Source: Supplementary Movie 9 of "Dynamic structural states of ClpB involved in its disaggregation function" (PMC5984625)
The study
The authors use high-speed atomic force microscopy (HS-AFM) to film single oligomers of purified Thermus thermophilus ClpB, an ATP-driven AAA+ protein that works as an assembly of several subunits. They compare nucleotide conditions, Walker-motif mutants, and mutants with repressed or raised activity. The N-terminal domain is deleted in the version they treat as wild type.

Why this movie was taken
It is part of the comparison of activity mutants. It shows the Y494D mutant, changed in the coiled-coil M-domain and called hyperactive, in 1 mM ATP. For these mutants, protein was preincubated in 2 mM ATP at 55 °C for 1 min, placed on bare mica and imaged in buffer at 25 °C. No cells and no fluorescent markers: colour shows height, brighter meaning taller, with dark mica as background. Single panel, one oligomer near the centre and parts of others at the edges. Printed clock 0 to 6.3 s; about 64 distinct frames, so about 0.1 s apart. Scale bar 5 nm. The height range for this movie is not given.

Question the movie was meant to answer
What shape does the mutant oligomer have in ATP, and does that shape change over time?

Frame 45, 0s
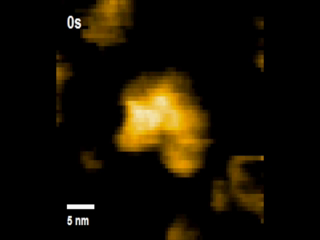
ClpB rescues aggregated proteins: in other work, six subunits form a two-tiered ring, with AAA+ modules NBD1 and NBD2 stacked, and ATP binding and hydrolysis move pore loops that pull a polypeptide through the central channel. The coiled-coil M-domain, inserted in NBD1, wraps around the outside of the ring and acts as a switch, holding activity down until the partner chaperone DnaK engages it. Y494D alters that switch and is called hyperactive, probably because it weakens the repressing M-domain contacts. With ATP present but no DnaK or substrate mentioned, the movie asks what shape the de-repressed assembly takes and whether it holds it.

At the start, the oligomer is neither a flat nor an even ring. It spans roughly 18–20 nm, and its subunits stand at unequal heights: a tall ridge occupies one side, while the flank and a protruding lobe lie lower. A cleft separates that lobe from the rest, and no clear central pore is resolved. This fits a distorted, perhaps open or spiral arrangement, although a tilted ring, a missing subunit or tip broadening could look similar. Which face is up, and how many subunits are present, cannot be read from one frame.

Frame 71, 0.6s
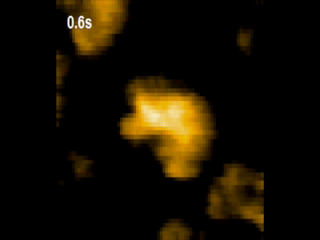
The Y494D oligomer keeps its open, asymmetric form for these 0.6 s while its parts shift slightly. The cleft never closes into a ring, and the lower lobe stays joined to the tall ridge throughout, so the open shape is not a single-frame accident.

The ridge holds its place until about 0.4 s, though its highest points flicker. From 0.5 s the arm on the other side of the cleft draws up into a short stub, and by 0.6 s the ridge extends down toward the lobe. A turn of the whole oligomer by roughly 15° on the mica accounts for much of this. The shortened arm and a footprint about a tenth smaller suggest that some subunits also tilted or slid.

Loosened M-domain contacts and ATP binding or hydrolysis could both favour such motion. Thermal wobble on mica or tip pushing could too, and one late change cannot be assigned to an ATP cycle.

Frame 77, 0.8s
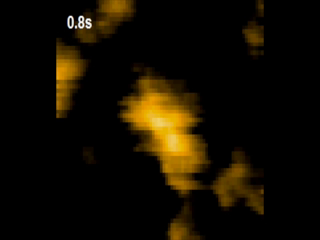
The Y494D oligomer first slides on the mica, and then its broad, open arc narrows abruptly into an oblique stack of subunits. At 0.7 s it has shifted by 2–3 nm relative to its neighbours, while its ridge stays broad and low material partly refills the cleft beneath the stub. By 0.8 s the ridge has given way to two smaller peaks along one diagonal, slightly lower than before. The outer flank is indented between them, leaving a waist, and the whole assembly has lengthened from about 18 to 22 nm.

The subunits probably slid or tilted at a weak interface, splitting the assembly into two still-connected groups. Weakened M-domain restraint could allow this, but rolling on mica, subunit loss or tip pushing could give the same outline. Edges ragged along the scan lines suggest motion faster than one frame, so the exact shape is uncertain. The slide just before shows that the oligomer is only loosely held on the surface, so movement as one body probably contributes, and nothing ties this step to ATP hydrolysis. A faint strand from its far end reaches a low neighbour, without showing binding.

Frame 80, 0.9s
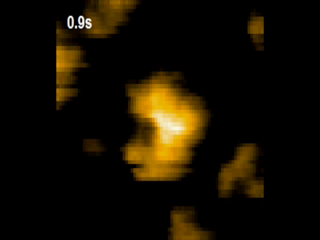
The Y494D oligomer recovers from the narrow, two-peaked stack to a broad, open arc within about 0.1 s, but the arc now faces a new way. Compared with its first half second it is turned by about 60° on the mica. The low lobe, which used to hang beside the cleft, now curls beneath it. The two peaks have merged into one taller ridge and the waist on the outer flank has filled in. Only faint, low material spans the mouth of the cleft, so the ring is still not convincingly closed.

Such quick recovery weakens my earlier suggestion of subunit loss, since rebinding a lost subunit would probably take longer. The assembly more likely stayed joined and swivelled on the surface, its subunits sliding or tilting about a flexible interface on the way, which loosened M-domain contacts might permit. Sixty degrees is also one subunit's share of a hexamer, so a gap passing to the next interface could look alike, and unlabelled subunits cannot tell the two apart. One change of this kind cannot be read as an ATP cycle.

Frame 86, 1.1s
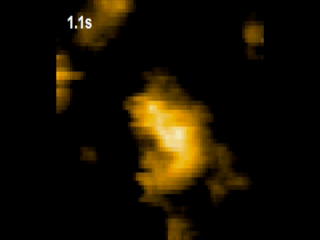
The Y494D oligomer stays open but redistributes its height, from one compact summit at 0.9 s to a long ridge crossing several subunits. At 1.0 s the ridge runs along the particle's length, with the low lobe still projecting beneath the cleft. By 1.1 s the ridge lies obliquely and its lower end hooks around toward that lobe, leaving the cleft smaller and partly filled by low material. A turn of about 20° on the mica explains the oblique ridge, while subunits at both ends probably rose or tilted as the arc tightened. The scan-line streaks at 1.0 s make that intermediate less certain.

The assembly has therefore not simply settled after the 0.8 s excursion, which supports a flexible set of interfaces. A low neighbouring particle now touches its outer flank, largely because the oligomer and all its neighbours shift by about 2 nm relative to one another in this frame. That contact is probably chance crowding and does not show subunit binding, or an ATP-driven step.

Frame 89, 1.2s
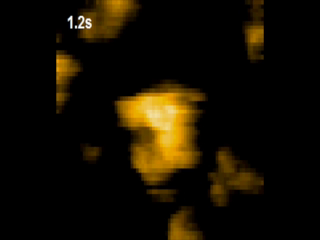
The Y494D oligomer shifts its tallest subunits toward one end of the arc while keeping the same open, asymmetric plan. The summit, at mid-ridge at 1.1 s, now sits toward the arm above the cleft, which has become broader and taller. The ridge's other end has sunk where it hooked toward the low lobe. The cleft persists as a shallow hollow with low material across its mouth, so the ring is still not convincingly closed.

Subunits at the arm probably rose as those near the lobe settled, a rocking that loosened M-domain contacts might permit. Tilting of the whole particle on mica would also raise one end and lower the other, and one step does not establish an ATP-driven sequence around the ring.

The whole oligomer has moved away from the low neighbour, leaving bare mica between them. That contact lasted about one frame, favouring chance crowding over subunit binding.

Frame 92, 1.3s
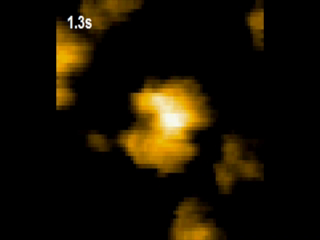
The Y494D oligomer swivels by about 30° on the mica, its arm end drawing back toward the ridge as its low lobe reaches further out beneath the cleft. The two ends move in opposite directions, beyond the drift shared by the neighbours, which is what a turn of the whole assembly would give. A notch also appears in the outer flank between the upper and lower subunit groups, recalling the 0.8 s waist, but the arc stays broad and the cleft persists with low material inside.

The summit returns from the arm to mid-ridge and becomes taller, so the 1.2 s shift was not the start of steady progress around the ring. A flat turn alone explains neither the notch nor the taller summit, so a slip or tilt at a weak interface may add to it, perhaps eased by the altered M-domain. A quick jump of the particle partway through one scan could also leave a notch, and nothing here identifies an ATP-driven step. The lobe now faintly meets a tiny low fragment, without clear binding.

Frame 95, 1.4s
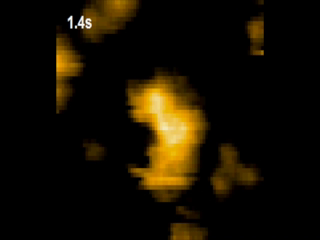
The Y494D oligomer unbends here, from a curled arc into a longer, narrower one with a wide-open mouth. The low lobe has swung out from beneath the cleft toward the arc's far end, and the low material inside the cleft is gone. The assembly is about a quarter longer, reaching about 21 nm, yet its tall ridge remains continuous, if lower. A nearby particle crossed by the same scan lines is not stretched, so general image distortion is unlikely, although the oligomer's own motion during the scan could exaggerate its length.

Subunits on either side of the cleft probably hinged apart while the remaining interfaces held. The outer notch has filled in, so the 1.3 s notch did not become a break. Ragged steps at the lobe suggest it was still moving during imaging. Loosened M-domain contacts could permit this opening, but tip pushing could too. The tiny fragment stays behind, arguing against its binding.

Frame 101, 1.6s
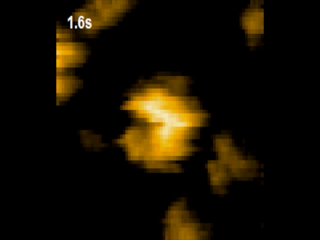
The Y494D oligomer refolds from its stretched arc into a compact, kinked cluster, so the opening at 1.4 s was another brief excursion and not a step toward breakup. By 1.5 s the low lobe has swung back beneath the cleft and low material fills the mouth, making a nearly continuous oval without a resolved pore. By 1.6 s both ends have drawn in against the shared drift. The assembly is about a quarter shorter, and its ridge bends sharply where the two subunit groups meet. The lobe stays much lower than the ridge across a narrowed cleft, so the ring is unevenly tiered even when compact.

Neighbours on the same scan lines are not shortened, arguing against simple image compression, although ragged edges make the sharpness of the kink uncertain. The subunits probably hinge about a retained interface, as weakened M-domain restraint might allow. Rolling on mica or tip forces could contribute, and repeated opening and closing still cannot be matched to ATP cycles.

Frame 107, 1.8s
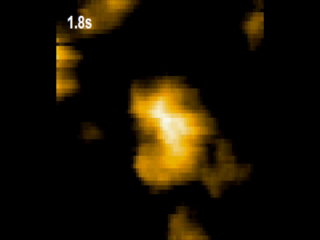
The Y494D oligomer relaxes from its kinked cluster into a longer arc, its tall subunits lining up again while it stays open and uneven. By 1.7 s it has also turned by about 30° on the mica, so that the arm overhangs a cleft floored by low material, and the summit has become a mid-ridge plateau with a smaller peak toward the arm. By 1.8 s most of that turn is undone and the peaks merge into one oblique ridge running down toward the lobe, which is broader and taller again beneath the cleft. The assembly has lengthened from about 15 to 19 nm, so the 1.6 s kink was another short-lived shape.

The subunits near the lobe probably rose and swung outward about the hinge, as loosened M-domain contacts might allow. Tilting on mica remains possible, and no step marks ATP turnover.

The low neighbour touches the outer flank again, through a faint bridge around a small gap. A repeated contact makes weak, passing attachment slightly more plausible, but crowding or tip broadening still suffices.

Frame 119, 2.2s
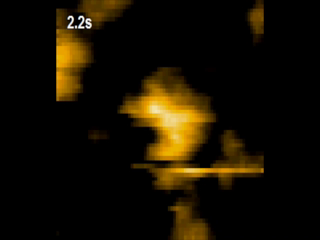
The Y494D oligomer holds its open, two-humped arc until about 2.1 s, then its lobe end comes apart abruptly. Up to then, the tall ridge only shifts between neighbouring peaks while the low lobe stays curled beneath the cleft, making this the steadiest stretch since the first 0.6 s. By 2.2 s the cleft is bare and wide, the arm juts outward against the shared drift, and the curled lobe is gone. Low material remains beyond the shortened ridge, across a thin gap.

The lobe subunits have probably been displaced or partly detached, perhaps at an interface loosened by the altered M-domain. However, a tall streak crosses this end along one scan line, so tip disturbance could have pushed the lobe or created the apparent gap. Whether it returns will help separate displacement from loss.

The low neighbour stayed bridged to the outer flank until 2.1 s before separating, so weak attachment now seems likelier than at the first, one-frame contact. Nothing ties its release to ATP turnover.

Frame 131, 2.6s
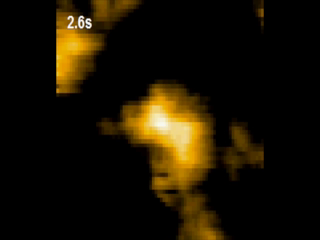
The Y494D oligomer regains its lobe within about 0.1 s, so the apparent break at 2.2 s was a brief displacement or tip disturbance, not subunit loss. By 2.3 s the lobe again curls beneath the ridge, joined along the outer flank, with low material flooring the cleft. This form holds through 2.4 s: a tall diagonal ridge and a much lower lobe, an incomplete, uneven ring with no resolved pore.

The lobe then weakens again. At 2.5 s a thin gap cuts its edge, and by 2.6 s it is low and ragged, while the summit has moved to the arm end and the ridge has bent. Subunits at the lobe probably sink or move faster than the scan can follow, as a loosened M-domain might permit. Whole-particle tilting or tip force could also do this, and no step identifies ATP turnover.

The lobe's end now meets another low neighbour, and the tiny fragment touches the arm intermittently; neither contact establishes binding.

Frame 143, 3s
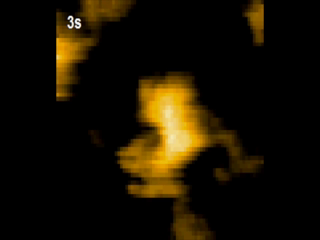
The Y494D oligomer recovers its low lobe again, then slides it sideways under the cleft while the tall ridge holds. By 2.7 s the assembly has turned by about 30° on the mica, its ridge nearly upright, and the lobe is broad and joined to it, so the ragged state at 2.6 s was another passing disturbance. A tall streak along one scan line crosses the lobe at 2.8 s, probably from the tip or a brief jump, yet at 2.9 s the lobe is smooth and rounded.

By 3 s the lobe reaches further beneath the cleft and has left the outer flank, exposing mica there, while the arm and nearby particles barely shift. A notch now partly splits the lobe. This local motion favours slip at the ridge–lobe interface over rolling of the whole assembly, and loosened M-domain contacts might permit it. Tip force remains possible, and no ATP step is identifiable.

The low neighbour stretches into a thin strand touching the outer flank, which it last met at 2.5 s. Repeated brief contacts suggest weak attachment or crowding, but not subunit exchange.

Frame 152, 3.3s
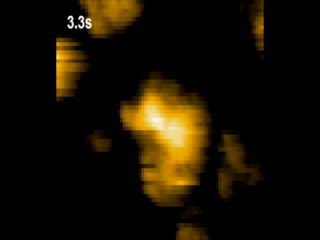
The Y494D oligomer first gathers its displaced lobe back in, then swings round on the mica by roughly 30–45° while staying open. By 3.1 s the notch is gone and lobe and ridge form one smooth arc, so the 3 s sideways slip did not split them. By 3.2 s the arm has moved out over the cleft as the lobe retreats toward the outer flank, and the ridge turns from nearly upright to diagonal. Opposite movement of the two ends fits an in-plane turn of the whole assembly, although bending between subunits could add to it.

By 3.3 s the summit sits nearer the arm and is taller, while the lobe end is lower, longer and ragged, with low material filling the cleft. The lobe subunits probably sank or slid outward through a loosened interface, but tilting or tip force could do the same, and no ATP step is identifiable.

The low neighbour's strand has let go by 3.1 s, touches again at 3.2 s and is free at 3.3 s, consistent with weak, passing contact.

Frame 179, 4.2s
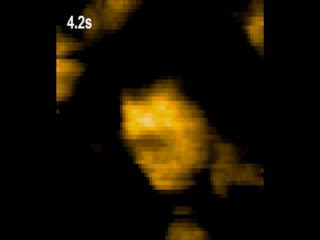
The Y494D oligomer switches from its open, ridged arc to a flatter, more closed oval, and this shape holds to the end of the interval. The lobe has re-formed by 3.4 s, thins to a low hook around a bare cleft at 3.5 s and is back by 3.6 s, with the tall diagonal ridge above it until 3.7 s. At 3.8 s the ridge has broken up and its height lies toward the arm. By 3.9 s the arm end is a broad plateau, joined to the lobe around a shallow hollow. The summit stays about a fifth lower than the ridge had been, on the displayed height scale, while the footprint grows slightly. The arm side remains taller and no through-pore is resolved.

The tall subunits probably settled as the arm and lobe closed the gap, evening out a spiral-like stagger. The oligomer's bulk falls by less than about a tenth, so height was mostly redistributed, not lost with a subunit. Loosened M-domain contacts and a changed nucleotide state could both favour this, but a ring tilting flatter on mica would look similar. Nearby particles do not dim as much, so a general loss of height contrast is unlikely.

The low neighbour touches the flank at 3.4, 3.8 and 4.1–4.2 s, still brief each time.

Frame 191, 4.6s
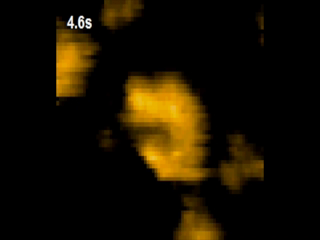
The Y494D oligomer keeps the flatter form it took at 3.9 s but rocks within it, ending as a C-shaped, almost complete ring. At 4.3 s the arm and lobe are close in height around a small hollow. By 4.5 s the lobe is low and ragged beneath a taller arm side. By 4.6 s the lobe has risen to the arm's height, the arm has settled slightly, and a continuous outer flank joins them around a wider hollow. Apart from a tip streak at 4.4 s, the arm side never regains the height of the earlier ridge, so the flattening has held even though the nearly level oval has not.

The hollow may be the mouth of the central channel, but its floor stays above mica and low material spans its open side, so neither a through-pore nor ring closure is established. Opposite height changes fit whole-ring tilting on mica as well as subunits rising and sinking in a loosened, spiral-like assembly. Tip streaks at 4.4 s make disturbance plausible, and no ATP step is identifiable.

The low neighbour mostly separates at 4.3 s, rejoins, then thins to a strand, still consistent with weak attachment or crowding.

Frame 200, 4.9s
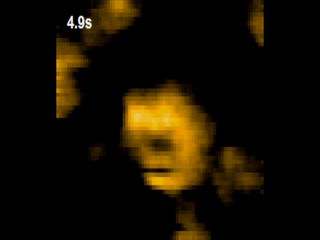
The Y494D oligomer narrows its C-shape into the most ring-like form so far, although the ring remains strongly uneven. At 4.7 s the lobe drops while the arm side stays tall, and low material walls off the hollow's open side. That wall persists at only about two-fifths of the arm side's height, and by 4.9 s the hollow has become a deeper pit enclosed all round. The pit sits where the central channel should open, but its floor is still above mica, so a through-pore is not shown.

The subunits probably drew together across the gap without levelling, giving a nearly closed, staggered ring with a low seam on its former open side. A gap narrower than the tip can enter would also appear as a low wall, so the ring may still be open there. Loosened M-domain contacts could tolerate that stagger, but a tilted ring would look similar, and no ATP step is identifiable.

A slit cuts the lobe at 4.8 and 4.9 s. Being straight and about one scan line thick, it more likely marks a jump of the lobe or tip than a real break, but its recurrence there suggests this end remains the most mobile or weakly held.

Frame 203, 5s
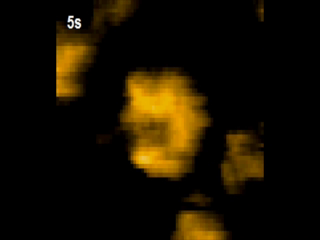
The Y494D oligomer stays ring-like but shifts its height around the ring: the lobe subunits rise while the arm side settles, leaving the rim more even than at 4.9 s. The lobe tip is now the tallest point and reaches further beneath the hollow toward the open side, while the outer flank remains continuous. The slit has gone within one frame, supporting a passing jump of lobe or tip over a real break.

The 4.9 s pit was not held. It has become a broader, shallower hollow with a raised floor, and low material still spans its open side, so closure there remains weak and no through-pore is shown. The lobe subunits probably swung inward and up about a flexible interface, as loosened M-domain contacts might allow. Whole-ring tilting could also swap the heights, and no ATP step is identifiable.

The low neighbour has separated clearly from the outer flank, and the strand below the lobe has also parted, consistent with weak, passing contacts.

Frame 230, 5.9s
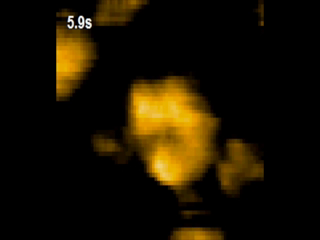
The Y494D oligomer holds its uneven, ring-like form through this interval, its longest such stretch so far, while the lobe keeps moving. The lobe's tall tip sinks by 5.1 s and recovers in part. From about 5.4 s the lobe draws back from the open side, beyond the shared drift, and by 5.7 s it forms a steeper peak pointing into the hollow.

The lobe then climbs sharply, overtaking the arm side at 5.8 s, and by 5.9 s both are tall and the hollow has shrunk to a shallow dimple. The arm side rises a little over the same frames, and joint rising fits a simple seesaw tilt poorly. The lobe subunits probably packed inward and stood up about flexible interfaces, as loosened M-domain contacts might allow. Whole-particle lift or tip effects remain possible. Only low material, less than half the height of the tall rim, spans the open side, no through-pore is resolved, and no ATP step is identifiable.

The low neighbour lies close to the outer flank from 5.4 s, with faint bridges in most frames up to 5.9 s. The enlarged tiny fragment also makes faint contact by 5.9 s, and neither contact shows binding.

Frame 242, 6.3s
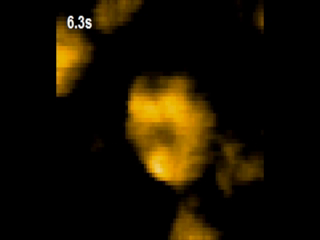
The Y494D oligomer ends the movie as a nearly closed but uneven ring, its central hollow reopening as the subunits spread slightly. The 5.9 s dimple is narrow at 6 s, widens by 6.1 s and is a rounded pit at 6.3 s. A low wall still spans the former open side, at about half the height of the lobe and arm side and no taller than it has been since 4.7 s. A seam or a gap too narrow for the tip therefore remains possible there. The pit floor stays above mica, so a through-pore is not shown.

The arm side is lower at 6.3 s while the lobe stays tall, so the joint rise at 5.9 s was not held. A slit in the lobe at 6.1 s and a tall streak on the arm side at 6.2 s vanish by the next frame, probably tip or subunit jumps.

Over 6.3 s the assembly moved from open arcs, often swivelling on the mica, to staggered, nearly closed rings. Flexible interfaces, probably loosened by the M-domain change, fit this, but tilting and tip force remain possible, and no ATP step is identifiable. The tiny fragment nearly disappears without disturbing the ring, so it was probably not part of it.

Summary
ClpB is an ATP-driven disaggregase. In other work, its six subunits form a two-tiered ring that threads aggregated polypeptides through a central channel, while the surrounding M-domains repress activity until DnaK relieves them [PMC6593972]. Y494D probably weakens that restraint: in hyperactive *E. coli* Y503D, probably the matching change, part of the M-domain becomes disordered or mobile [PMC4023160].

In this movie, one Y494D oligomer in ATP stays assembled for 6.3 s but keeps changing shape. From 0 to 3.7 s it is an open arc, with a tall ridge and a lower lobe beside a cleft. Between 0.6 and 0.9 s it slides 2–3 nm relative to its neighbours, passes through a narrow stack (0.8 s) and comes to face about 60° away from its first pose. It stretches at 1.4 s, kinks at 1.6 s and often swivels by 20–30°. The lobe seems to break away at 2.2 s, where a tip streak crosses it, but returns by 2.3 s. At 3.8–3.9 s the ridge drops by about a fifth in displayed height and does not recover. The flatter assembly rocks at 4.3–4.6 s, then stays ring-like but uneven from 4.7 s, with a low wall across its former open side. Flexible interfaces fit this behaviour, but tilting, surface motion and tip force also contribute uncertainty.

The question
The movie answers partly. The Y494D oligomer has no single fixed shape in ATP: it is an open, asymmetric arc until 3.7 s, a flatter oval at 3.9–4.2 s, and a nearly closed, uneven ring at the end. The authors' file description calls it an open-form oligomer. The low seam that persists fits that name: in related work, open forms are those in which two neighbouring subunits separate at a seam [PMC8376356].

The same paper's wild-type-like ΔN ClpB movie, at 1 mM ATP by its title card though listed as 2 mM, gives a useful contrast. That oligomer is mostly a round ring, whose lowest rim point is typically about 70% of its rim height and whose hollow drops to about 15%. In Y494D from 4.7 s the figures are about 45% and 35%. One oligomer of each, with unknown height ranges, suggests but cannot prove that Y494D causes the difference, and no nucleotide other than ATP was compared. Subunits cannot be counted, and a spiral cannot be separated from a tilted ring.

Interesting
First, motion concentrates at the lobe end, which is displaced at 2.2 s, ragged at 2.6 s, slides at 3 s and thins at 3.5 s while the ridge holds. This may mark the seam between two subunits. Confidence is moderate, because tip streaks often cross that end. Rotating the scan direction, lowering tip force and cross-linking interfaces would test it.

Second, the flattening at 3.8–3.9 s lasts to the end with little loss of bulk, while neighbours do not dim as much. The oligomer could be switching from a staggered to a more level, closed state, or settling flatter on mica. Confidence is low for the cause, with one such change. Longer recordings of many oligomers, with ATP, ADP or a slowly hydrolysed analogue, and on different surfaces, would separate these.

Third, the turn of about 60° by 0.9 s equals one subunit's share of a hexamer. It could be the whole oligomer swivelling on mica, which its slide at 0.7 s favours, or a gap passing to the next interface. Confidence is low. Marking one subunit with a bulky tag would decide. The same loose hold on the surface may explain why a low neighbour touches and leaves the outer flank many times, so those contacts need not mean subunit binding.

